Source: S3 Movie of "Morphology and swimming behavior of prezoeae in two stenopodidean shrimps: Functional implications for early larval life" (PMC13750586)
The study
The authors collect egg-bearing females of two shrimps in Japan, the deep-sea sponge-associated Spongicola venustus and the shallow-water free-living Stenopus hispidus, let the eggs hatch in aquaria, and describe the form and behavior of the prezoea, the brief stage just after hatching in which the whole body is enclosed in a thin embryonic cuticle.

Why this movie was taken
It records the swimming of a Spongicola venustus prezoea; a companion movie shows Stenopus hispidus. It is a single view, with no stain or fluorescent marker, filmed in 8x slow motion with an iPhone 11 mounted on a stereomicroscope. The paper's figure made from this movie is labelled as ventral views. Body parts named in the paper include the cephalothorax, antennules, antennae, pleon and telson. No clock or scale bar is visible in the two frames seen; preserved prezoeae of this species are about 3.6 mm long. The file has 1020 frames but only about 340 distinct ones, so many are repeats; the real time per file frame is not stated.

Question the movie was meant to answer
Does the prezoea move by itself, and if so, which body parts move, how, and in which direction does the animal travel?

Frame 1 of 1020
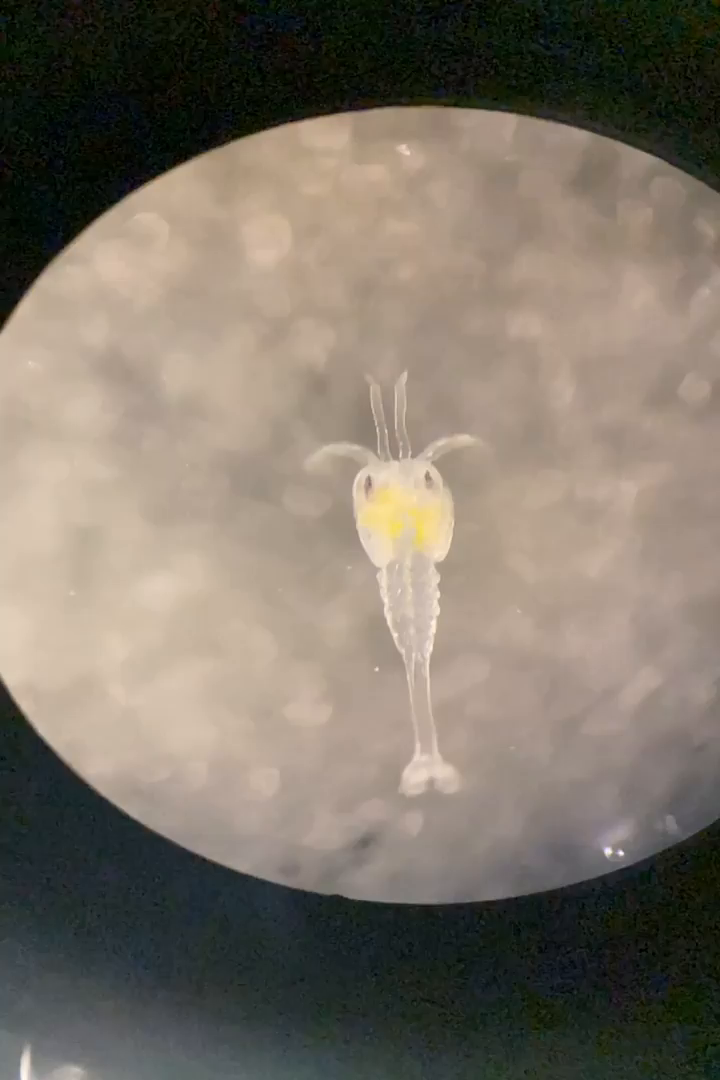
The animal is a newly hatched *Spongicola venustus* prezoea, a brief stage in which a thin embryonic cuticle still encases the whole body. Decapod zoeae typically swim with the setose exopods of their thoracic limbs, but in prezoeae generally the limbs and setae remain sheathed, so any thrust must come from parts that can move within or along with that cuticle. The movie asks whether this larva propels itself, with which parts, and in which direction.

Its paired antennules project straight ahead of the cephalothorax, while the antennae arch out to either side like oars. Dark eye pigment is already present, and the strongly coloured mass in the cephalothorax is probably remaining yolk, which would fuel the larva before it feeds. Behind it the trunk tapers, its scalloped margins probably marking body segments, to a slender rear pleon and a two-lobed telson.

At this moment the body is straight, with the pleon extended rather than flexed, and the antennae are spread nearly symmetrically with their tips curving backward. Those tips are blurrier than the antennules, which could mean they are sweeping or simply lie out of focus. The antennae are therefore the leading candidates for propulsion, but one frame shows neither a stroke nor a direction of travel.

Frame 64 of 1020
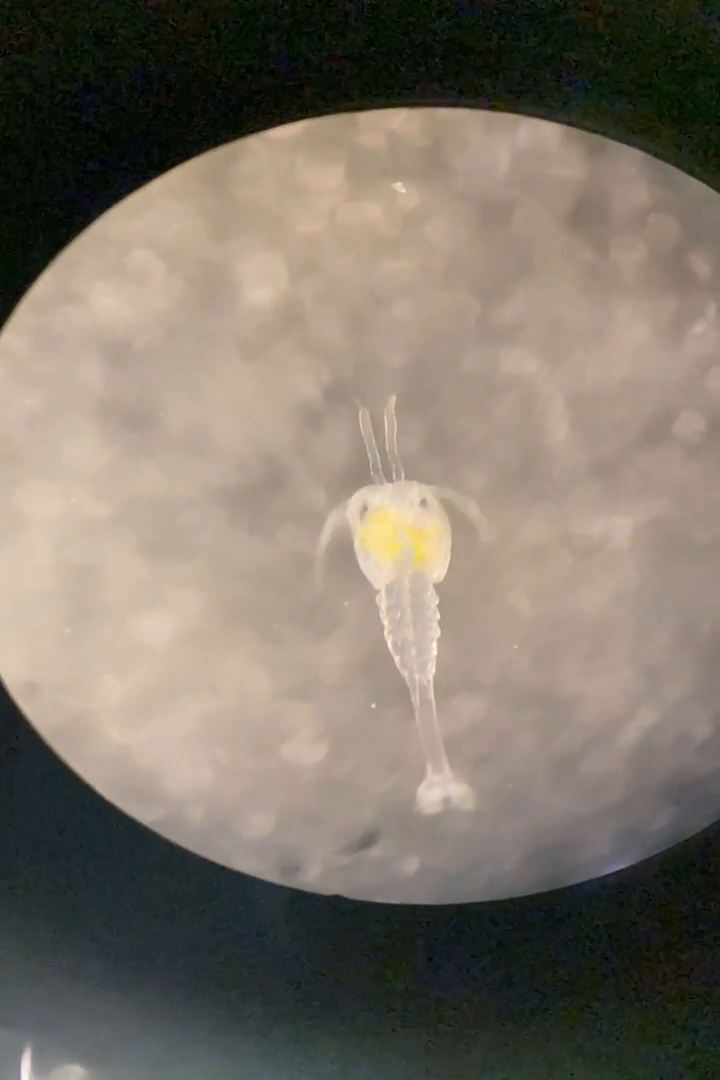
The prezoea is moving under its own power, and its antennae are doing the rowing. Both antennae beat together through three full cycles and are now partway through a fourth backward sweep. This makes motion the likelier cause of the blurred tips noted earlier. The antennules keep pointing forward, and the pleon and telson show no flexion stroke; the body only turns by a few degrees.

The larva sits further tailward in view, but the dish background and the specks resting on it have shifted further the same way. Over the dish, each sweep carries it headfirst about 4% of its body length (antennules excluded), and each forward swing gives back 2–5%, leaving only 3–4% in all. Copepod nauplii, which also row with paired head limbs in viscous water, likewise slip back on recovery (PMC3480368).

Antennal muscles probably drive each sweep. The antennae are long during the sweep but bend into a hook as they start forward, bases leading and tips trailing. A bent return probably cuts drag, and that asymmetry would give net thrust.

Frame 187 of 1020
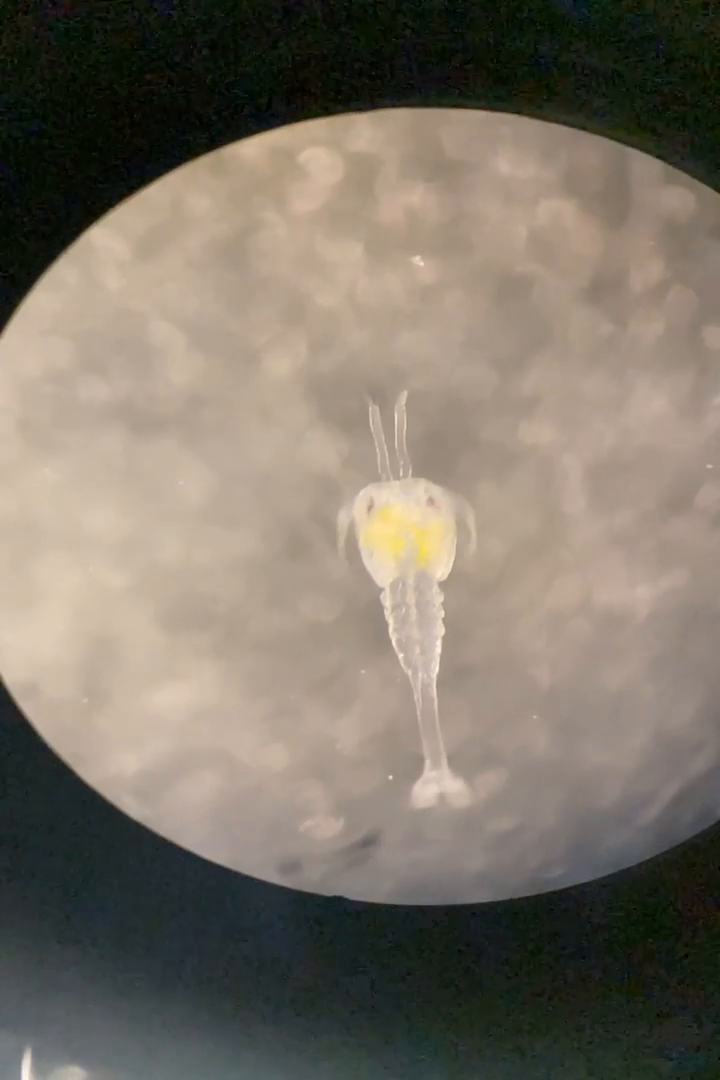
The prezoea is now clearly swimming headfirst, and its progress is locked to the antennal stroke. Measured over the dish, which shifts tailward beneath it, the larva gains roughly a quarter of its body length (antennules excluded), far more than before, in about six further sweeps.

The gain comes as both antennae sweep from outstretched to tucked beside the cephalothorax, about 4–7% each time. When they swing forward again the body visibly slips back, usually by 1–4%, until the next sweep restarts the advance. Drag on the forward-swinging antennae probably cancels any glide and then pushes the larva back a little.

The antennae have just reached the tucked position, at the end of a sweep. In earlier cycles the compact, hooked posture follows straight after this point, as the bases start forward and the body stops gaining. That fits bending on recovery, although foreshortening may exaggerate it.

The antennules, pleon and telson stay passive and straight, so paired antennal muscles probably supply the thrust, with roughly symmetrical beating holding the heading.

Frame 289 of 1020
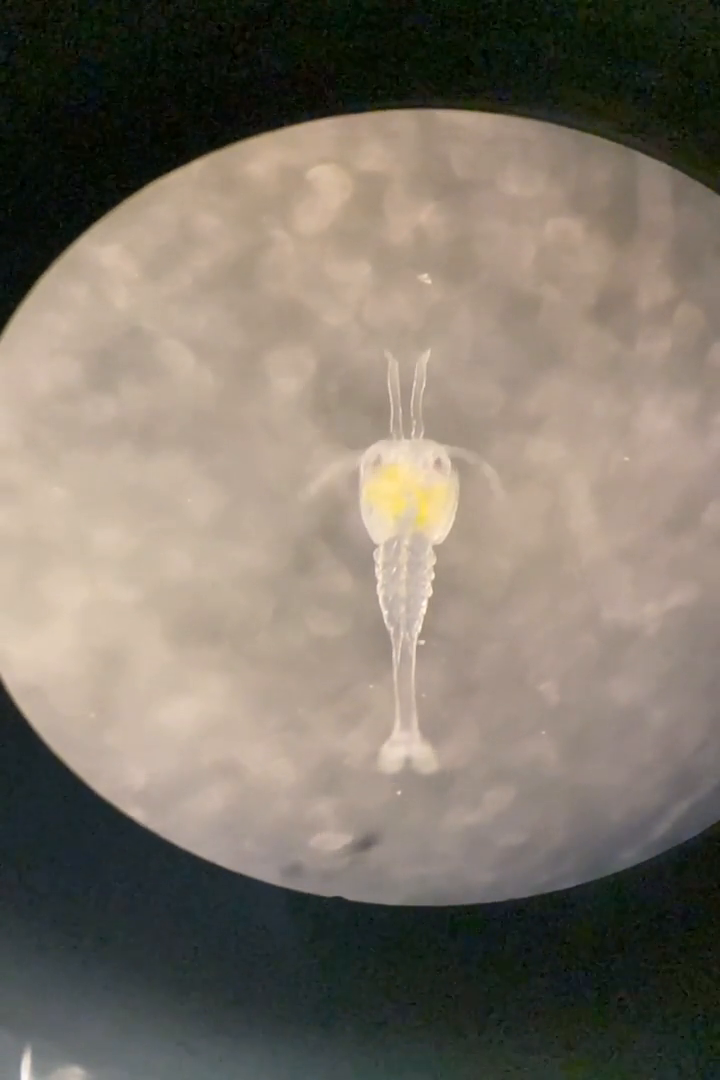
The prezoea rows through about five more cycles, and together these paired antennal sweeps carry it headfirst about 18% of its body length (antennules excluded) over the dish. Each sweep adds about 5–6% as the antennae pass from forward reach to tucked beside the cephalothorax. Each forward swing costs 1–3%. The antennae are now sweeping back again and the body is advancing with them. Such stop-and-go travel fits a small larva whose motion water drag quickly damps.

The forward swing has its own shape: the base of each antenna leads, the tip trails, and the limb bends into a hook beside the eye before straightening at forward reach. During the sweep the antennae are long. This supports bending on recovery as the way they cut drag.

The body also turns about eight degrees, in steps that fall mostly within the sweeps. Slightly unequal thrust could cause this, so my earlier suggestion that symmetrical beating holds the heading was too strong, though foreshortening or water motion could contribute. The pleon and telson again make no flexion stroke.

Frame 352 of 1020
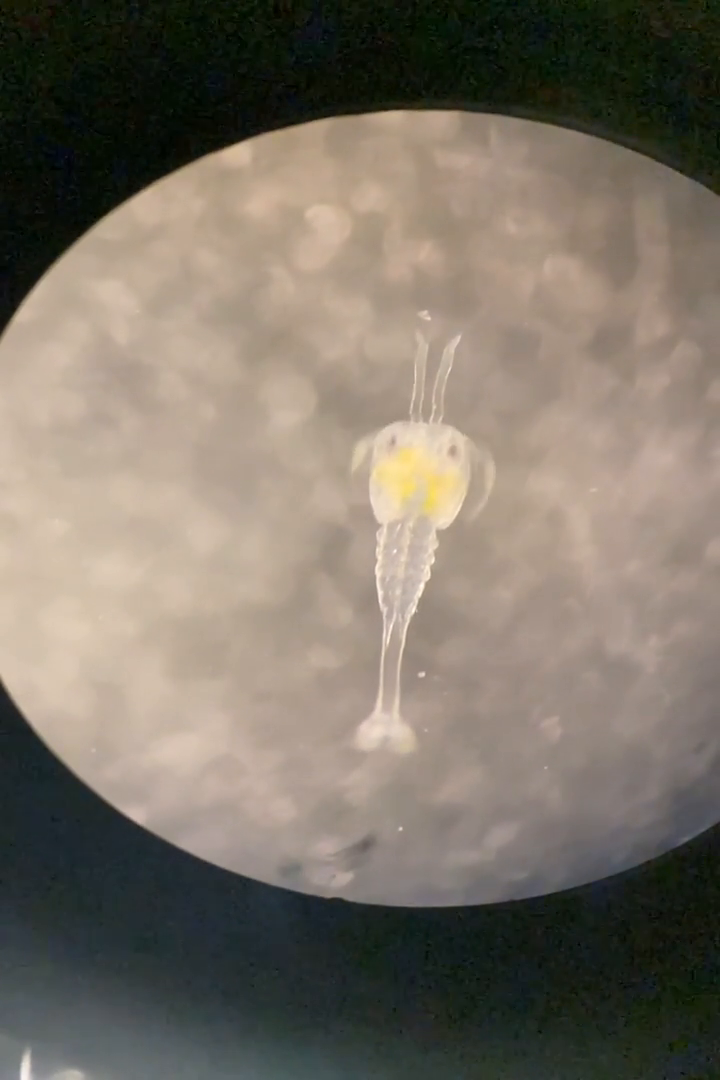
The prezoea keeps rowing headfirst and gains about a sixth of its body length (antennules excluded) over the dish. It first finishes the sweep already under way, for about 3%, then completes three more. These sweeps to the tucked position add about 5%, 7% and 6%. On each forward swing the larva slips back by 1–2%. The antennae have now just tucked beside the cephalothorax, at the end of the latest sweep.

The larva also turns seven or eight degrees, away from the antenna that reaches further forward before sweeping back. A longer arc there could produce more thrust and swing the head round. This supports unequal stroking as a steering effect, though foreshortening or water motion remains possible. In copepod nauplii, slightly asymmetric strokes do reorient the animal (PMC3480368). Nothing shows whether the turn here is controlled. The antennules, pleon and telson simply follow the body, without a stroke of their own.

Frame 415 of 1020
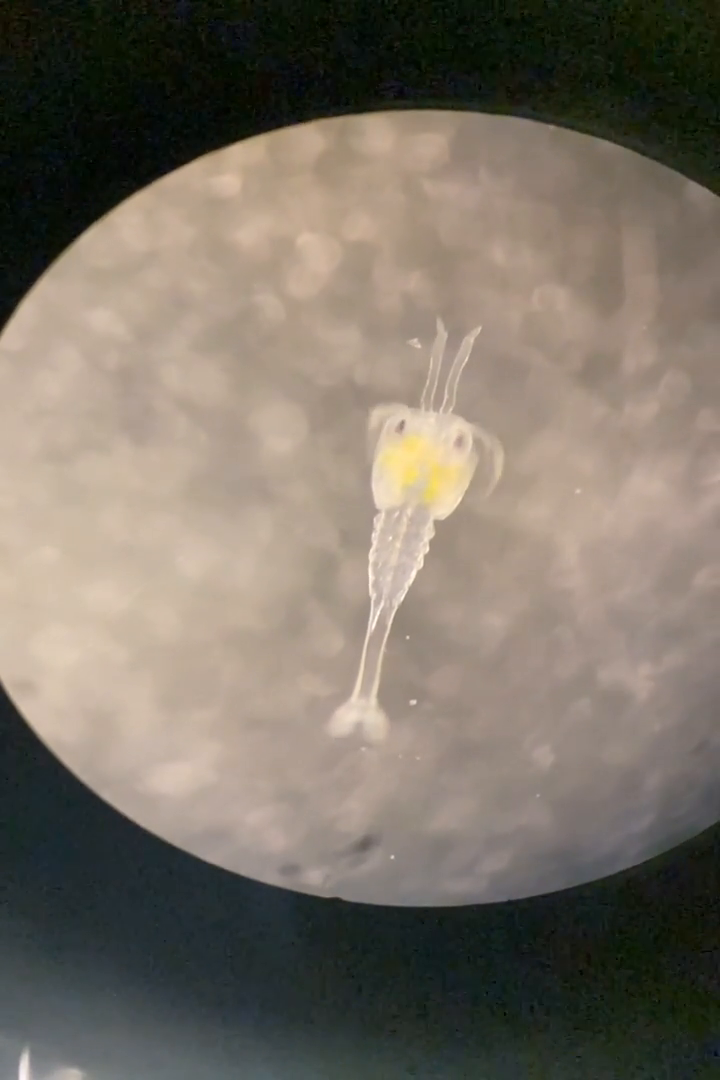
The prezoea keeps a regular rowing rhythm and turns in step with it. Three forward swings alternate with three sweeps to the tucked posture, about 20 file frames per beat, and carry it headfirst about 13% of its body length (antennules excluded) relative to the dish background and the specks nearest its path. One speck off to its side drifts much less, so local water motion makes that figure approximate. Nearly all the gain comes during the sweeps; on each forward swing the larva stalls or slips back slightly.

The heading swings about 7° the same way as before, roughly 2° with each sweep, and holds between sweeps. This stepwise turn ties rotation to the stroke and makes a steady current alone an unlikely cause. The antenna on the outside of the turn again reaches further forward before each sweep, so it probably pushes through a longer arc. It is bent into a hook now, as the next forward swing begins, more sharply than its partner; a slight body roll could exaggerate both differences. The pleon and telson still make no flexion stroke.

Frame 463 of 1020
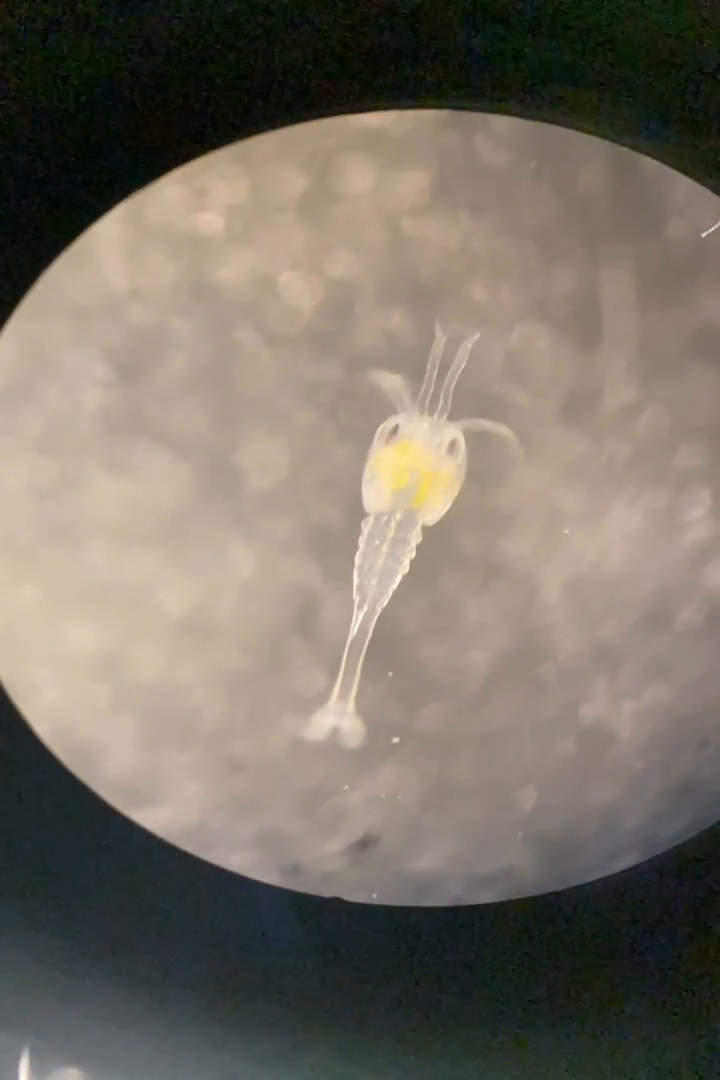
The prezoea keeps rowing headfirst: two antennal sweeps, separated by a forward swing, carry it about a tenth of its body length (antennules excluded) over the dish. The forward swing that opens the interval costs about 3%. The two sweeps then add about 6% and 7%, each starting slowly as the antennae leave their forward reach and accelerating as they sweep back. The swing between them costs about 1% and the last one almost nothing, and the larva now has both antennae forward again, ready to sweep.

It turns only about 3–4° more in the same direction, mostly during the sweeps. The outer antenna still reaches further forward, supporting unequal stroking as the probable cause of the turn.

The outer antenna is long and nearly straight as it is swept back, then hooks as soon as it starts forward. The hook therefore marks the return and not the power sweep, whether it comes from bending under water load, active flexion or foreshortening. The antennules, pleon and telson still only follow the body.

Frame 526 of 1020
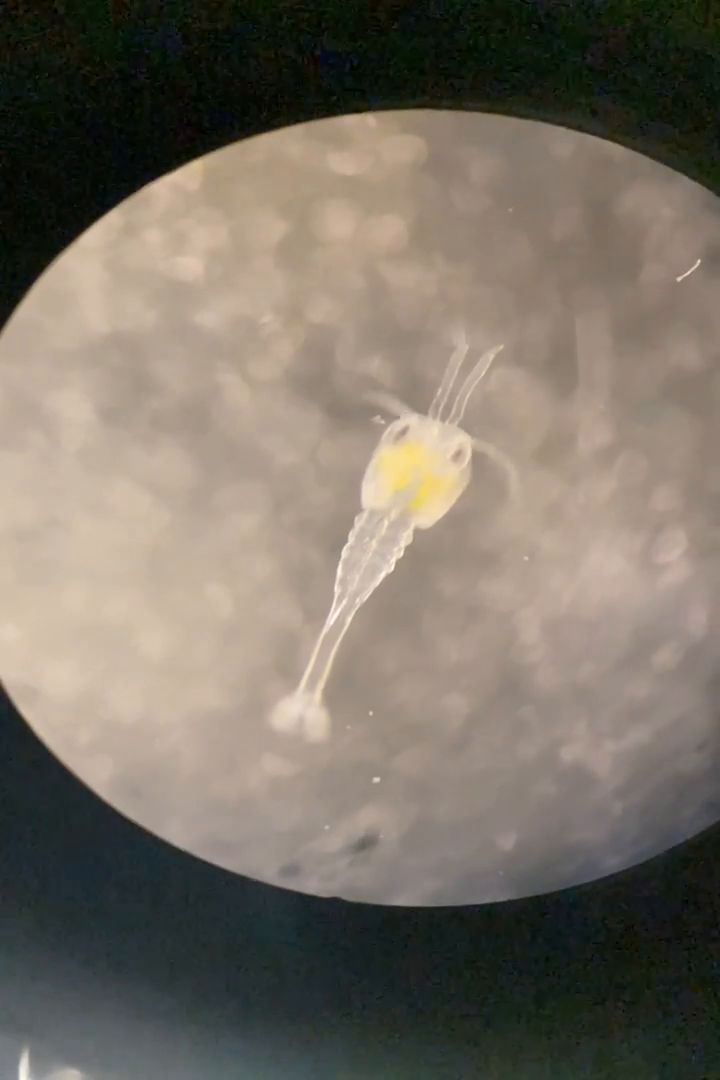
The prezoea adds three more paired antennal sweeps, begins a fourth, and gains about 15% of its body length (antennules excluded) headfirst. The full sweeps yield roughly 5–6% each. The first forward swing loses nearly 4%, the next about 1% and the last nothing, so drag on the returning antennae varies between strokes, probably with how they are bent or angled.

The body turns another 9–10° the same way, 2–3° with each sweep and little between. On the forward swing the outer antenna draws into a short hook while the inner one stays long and curved. This fits unequal stroking, although body roll could foreshorten the outer antenna.

Most specks shift in step with the dish, and one beside the outer antenna's tip is not displaced by the strokes. Those specks probably rest on the dish, making this progress over the bottom. A few specks to the side drift differently, so the water itself may be moving. The straight pleon and telson still supply no stroke.

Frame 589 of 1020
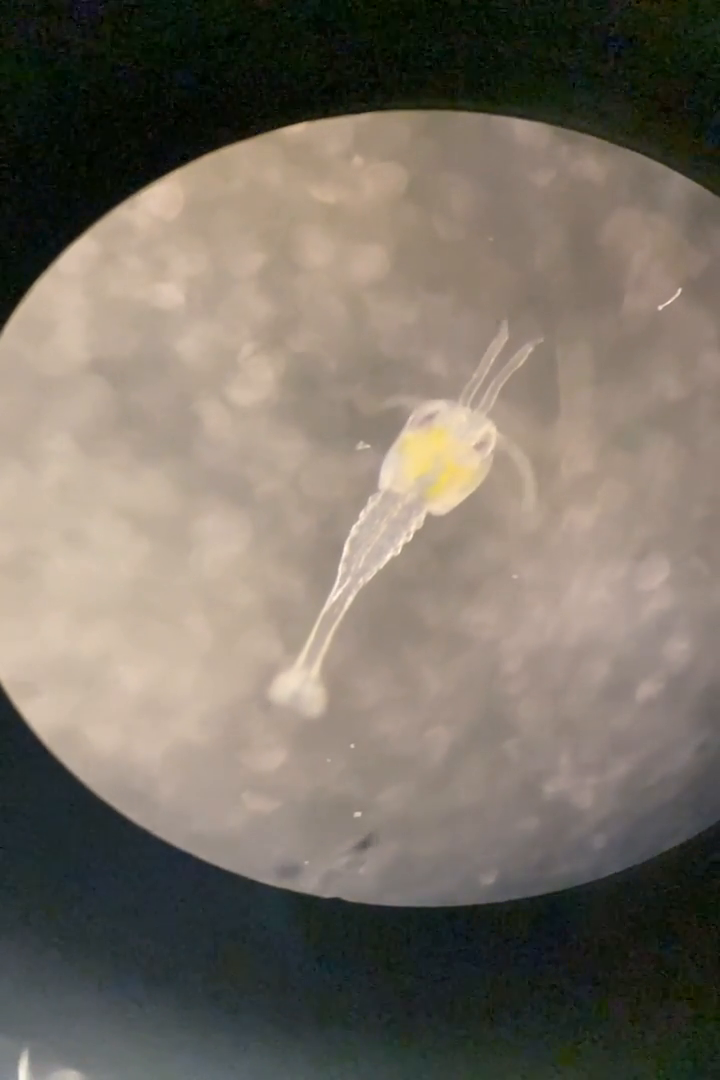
The prezoea repeats its rowing cycle and gains about 16–17% of its body length (antennules excluded) over the dish, still headfirst. It finishes the sweep it had begun, adds two full ones worth about 8–9% each, and is now partway through the next, with its antennae outstretched sideways and the body advancing. The first two forward swings cost about 2–3% each, the latest less than 1%.

The same turn continues, but more slowly: about 6–7° against 9–10° before, although the sweeps are stronger. Forward thrust and turning therefore do not scale together, as expected if turning depends on the left-right difference rather than total force.

The outer antenna draws into a short hook beside the eye on every forward swing, as the body stalls, while the inner one arches wide. Swept back, both look long. The inner eye has moved to the margin of the head, so the body is rolling. That would shorten the outer antenna in view and weakens unequal reach as the reason for the difference. The pleon and telson still trail without flexing.

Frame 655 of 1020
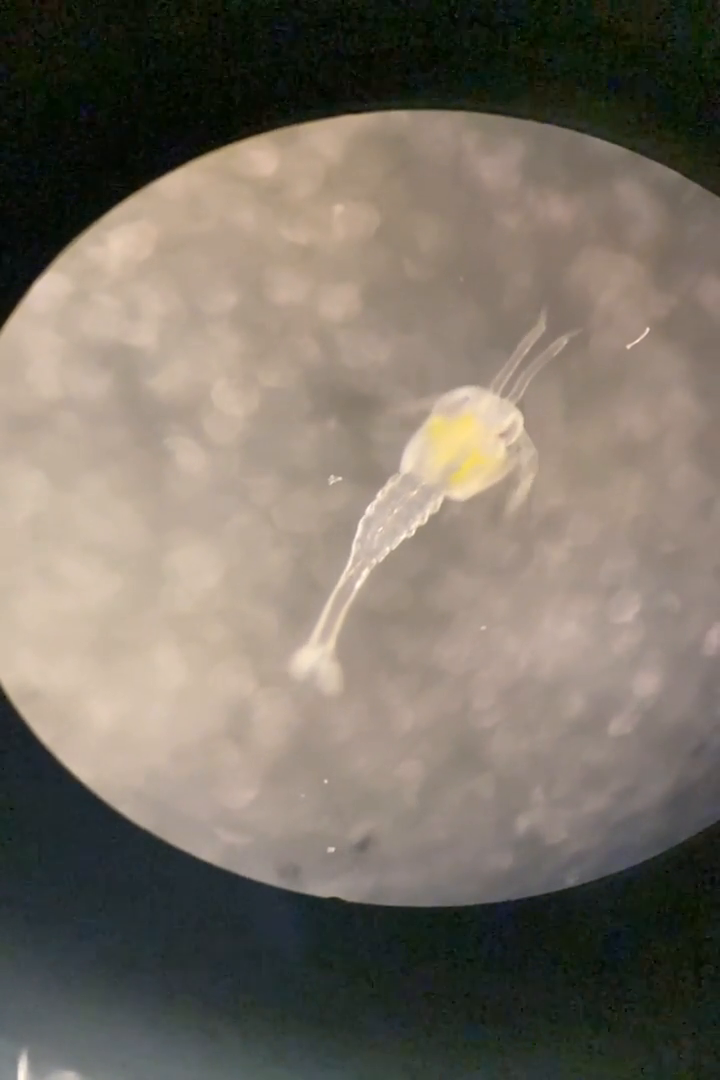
The prezoea speeds up, gaining about 20–22% of its body length (antennules excluded) headfirst over the dish. Much of that comes in two strong sweeps near the end: one adds about 9%, and the one now under way has already added about 5%. The beat stays near 20–24 file frames, so the larva gains more per sweep and does not beat faster. The pleon and telson make no flexion stroke.

The stop-and-go pattern persists. The larva stalls as the outer antenna curls into a hook beside the eye and the inner one arches wide, at the end of each forward swing. It then surges as both sweep back. The last forward swings cost about 2% and then nothing, so the returning antennae may meet less drag, or some glide may survive.

The body turns 3–6° more in the same direction. The inner eye now bulges at the head margin and the pleon looks gently bent, both expected if the body has rolled and shows its curvature obliquely. Faster progress with little turning suggests more nearly balanced left and right thrust.

